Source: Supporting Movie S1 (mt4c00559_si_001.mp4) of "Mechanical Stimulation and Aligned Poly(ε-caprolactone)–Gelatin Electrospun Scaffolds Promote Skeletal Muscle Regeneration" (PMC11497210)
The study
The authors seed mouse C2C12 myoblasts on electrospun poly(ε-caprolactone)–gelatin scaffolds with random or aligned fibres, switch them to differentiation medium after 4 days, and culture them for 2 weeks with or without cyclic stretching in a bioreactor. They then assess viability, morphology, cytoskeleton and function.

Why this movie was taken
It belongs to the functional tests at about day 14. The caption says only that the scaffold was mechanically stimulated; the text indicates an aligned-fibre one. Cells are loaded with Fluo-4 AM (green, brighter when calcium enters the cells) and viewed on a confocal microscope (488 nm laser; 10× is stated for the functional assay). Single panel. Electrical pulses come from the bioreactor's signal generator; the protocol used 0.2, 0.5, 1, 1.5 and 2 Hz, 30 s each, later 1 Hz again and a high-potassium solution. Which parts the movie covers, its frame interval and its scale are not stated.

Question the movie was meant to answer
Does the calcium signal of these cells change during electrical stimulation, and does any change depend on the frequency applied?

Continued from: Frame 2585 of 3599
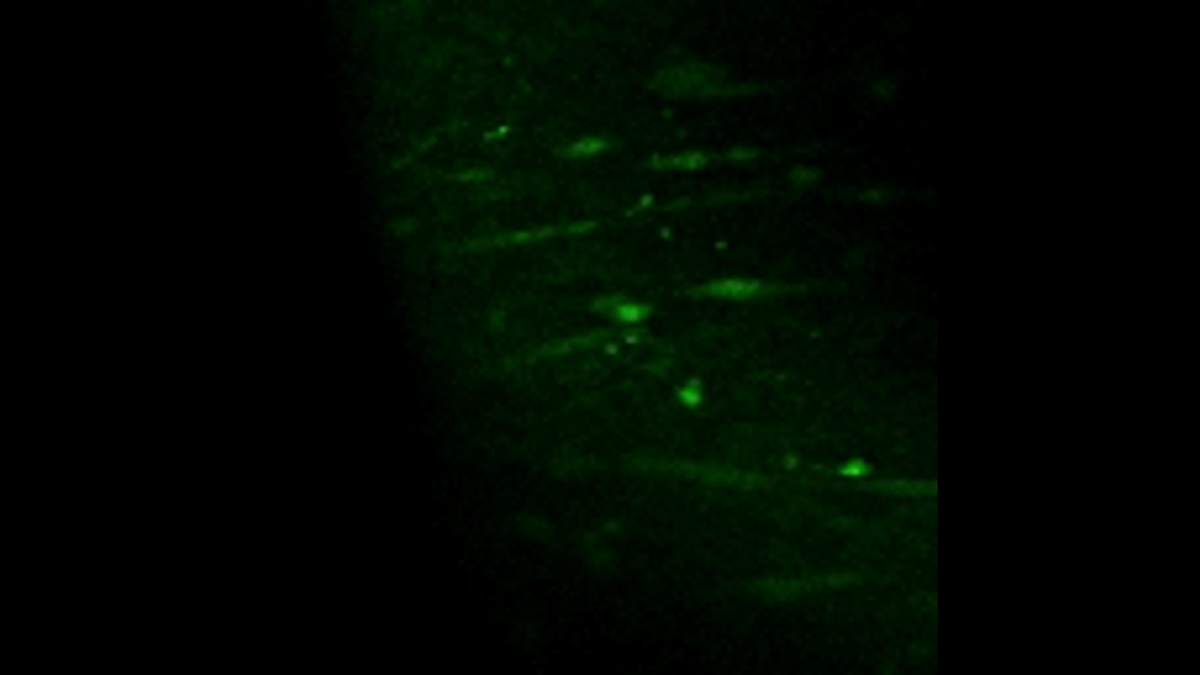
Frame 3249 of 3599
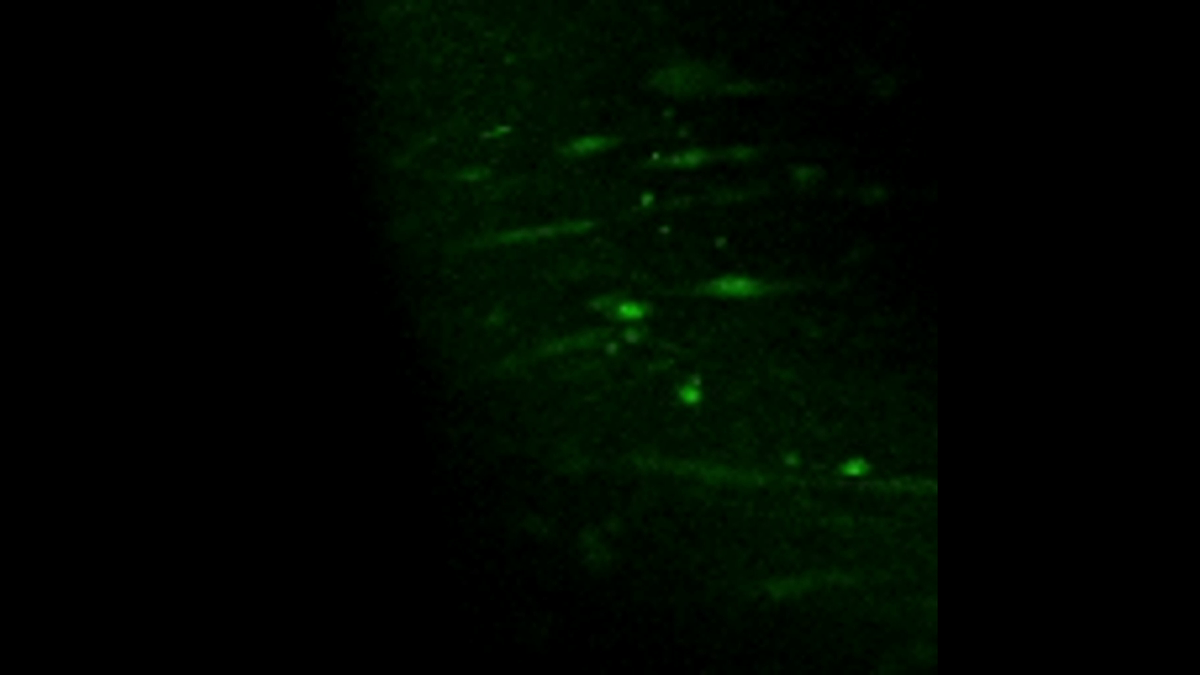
The muscle cells answer the high-potassium solution with a broad but staggered calcium rise, then recover. With the K+ label in place, a short spindle near the upper scaffold edge flares first and more than doubles its signal. The long lower strip, the spindle above the cluster and the edge strip follow, and the strip beside the cluster comes last, about 11 s after the first. Potassium probably reaches cells at different times, or they differ in excitability. Most compact cells change little; one beside the lower strip's continuation brightens slightly as the label arrives, before the main rise.

The set of responders differs from that under pulses. The short spindle showed no pulse response, and the spindle above the cluster almost none, yet both rise strongly now. The spindle below the lower strip answered 1.5 and 2 Hz but hardly responds. High potassium depolarises the membrane without needing an action potential, probably engaging Cav1.1 and RyR1, so it can reveal a calcium source in cells that pulses did not recruit. Fluo-4 cannot exclude entry.

Most rises last about 12 to 17 s at half height and largely fall before the label leaves; the spindle above the cluster takes far longer. Voltage-sensor inactivation with SERCA clearance, or dilution of potassium, could end them. Recovery argues against lasting overload, and no clear shortening shows contraction.

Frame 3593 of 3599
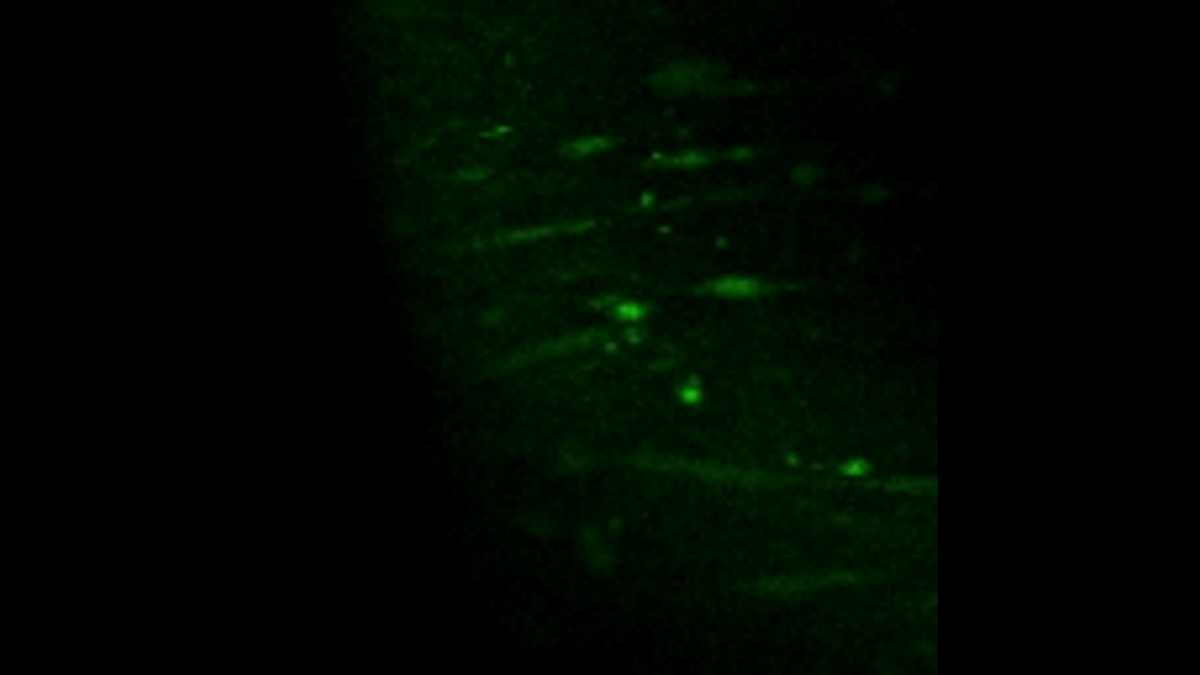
The muscle cells end the movie at rest, with no label present and no new flash or wave. The edge strip, the strip beside the compact cluster and the long lower strip stay low, while the spindle above the cluster finishes its slow decline from potassium. The compact cells keep their place, and no cell visibly shortens. SERCA and membrane pumps are probably holding calcium near rest. Whether the cells could respond again is untested: the voltage sensors may still be inactivated if potassium remains high.

Across the movie, several elongated cells flash once per pulse at 0.2 and 0.5 Hz, follow faster trains in varying degree, and quieten within seconds of the pulses ending, so at least part of the excitation–calcium pathway probably works. The flash rate therefore depends on frequency. Whether flash size or fusion does is uncertain: at 1 and 2 Hz the images meet the pulses in step and cannot show the dips. The lower strip was strongest at 2 Hz, its continuation dropped out of the two fastest trains, and the second 1 Hz response was weak. Contraction is not established.

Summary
C2C12 muscle cells elongated along the scaffold raise cytosolic calcium, reported by Fluo-4, in time with electrical pulses and again under high potassium, and clear it afterwards. In mature muscle, depolarisation acts through Cav1.1 and RyR1 to release stored calcium, and SERCA recovers it. The same route is probable here, but calcium entry is not excluded.

The cells rest until about frame 200. Several then flash together once per pulse: six times at 0.2 Hz (199–379) and fifteen times at 0.5 Hz (541–715), as 30 s blocks would give. About nine tenths of a 0.2 Hz flash is gone a second later. The cells respond again at 1 Hz (907–1087), 1.5 Hz (1267–1447) and 2 Hz (about 1621–1819), where the long lower strip and its continuation respond most. They fall quiet within a second or two after each train. The repeated 1 Hz block (1975–2179) evokes a small response in a few cells, and a long rest follows. Under the K+ label (2803–3061) calcium rises cell by cell, then recovers. Flash spacing gives about six movie frames per second, so the movie spans roughly ten minutes.

Fusion, sarcomeres and contraction are not established. The scaffold shifts during the 1.5 and 2 Hz blocks, but compact cells do not visibly move with individual pulses.

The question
The calcium signal does change during stimulation: the same elongated cells flash in step during the trains and are quiet in the gaps (385–529, 721–809, 1093–1261, 1831–1969), while compact cells stay nearly steady.

Frequency sets how often the cells flash, directly countable at 0.2 and 0.5 Hz. Whether it changes flash size, or makes flashes merge, is not settled. Images taken about once a second meet 1 and 2 Hz pulses at a fixed phase, so the raised, even signal there is not evidence of summation. At 1.5 Hz, alternate images fall at two phases, and the strip beside the cluster is still above rest in the dim one, which suggests slight overlap. The fast fall after 0.2 Hz pulses argues against strong overlap at 1 Hz; for comparison, human myotubes clear calcium with a time constant near 0.9 s after a short high-frequency train (PMC4545874). Frequencies rose in order, so rate and history are confounded.

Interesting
The lower strip's continuation follows slow pulses, then drops out suddenly about 23 s into 1.5 Hz and about 13 s into 2 Hz, while other cells continue. It recovers with rest and flashes strongly at the end of 2 Hz. Lost excitability during fast trains is a better guess than empty stores. I am fairly sure of the 1.5 Hz dropout and less of the 2 Hz one, where sampling phase or scaffold drift could contribute. Faster imaging with a voltage dye would separate missed action potentials from failed release.

Pulses and potassium recruit different cells. A short spindle near the upper edge showed no detectable pulse response yet flares first and most under potassium; the spindle below the lower strip answers 1.5 and 2 Hz pulses but hardly responds to potassium. Some cells may have a working calcium source but not fire action potentials, or lie badly in the field. I am fairly sure of the pattern, unsure of the cause. Higher field strength, calcium-free medium, RyR1 block and later staining for myosin heavy chain, Cav1.1, RyR1 and sodium channels would test this, with a tracer dye to time the solution's arrival.

The second 1 Hz response looks weaker than the first, yet potassium still raises calcium. Confidence that release fell is low, because sampling phase, focus and dye loss could all contribute. Randomised frequencies imaged much faster than the pulses, with recorded pulse times, would settle both this and the 2 Hz response of the lower strip.

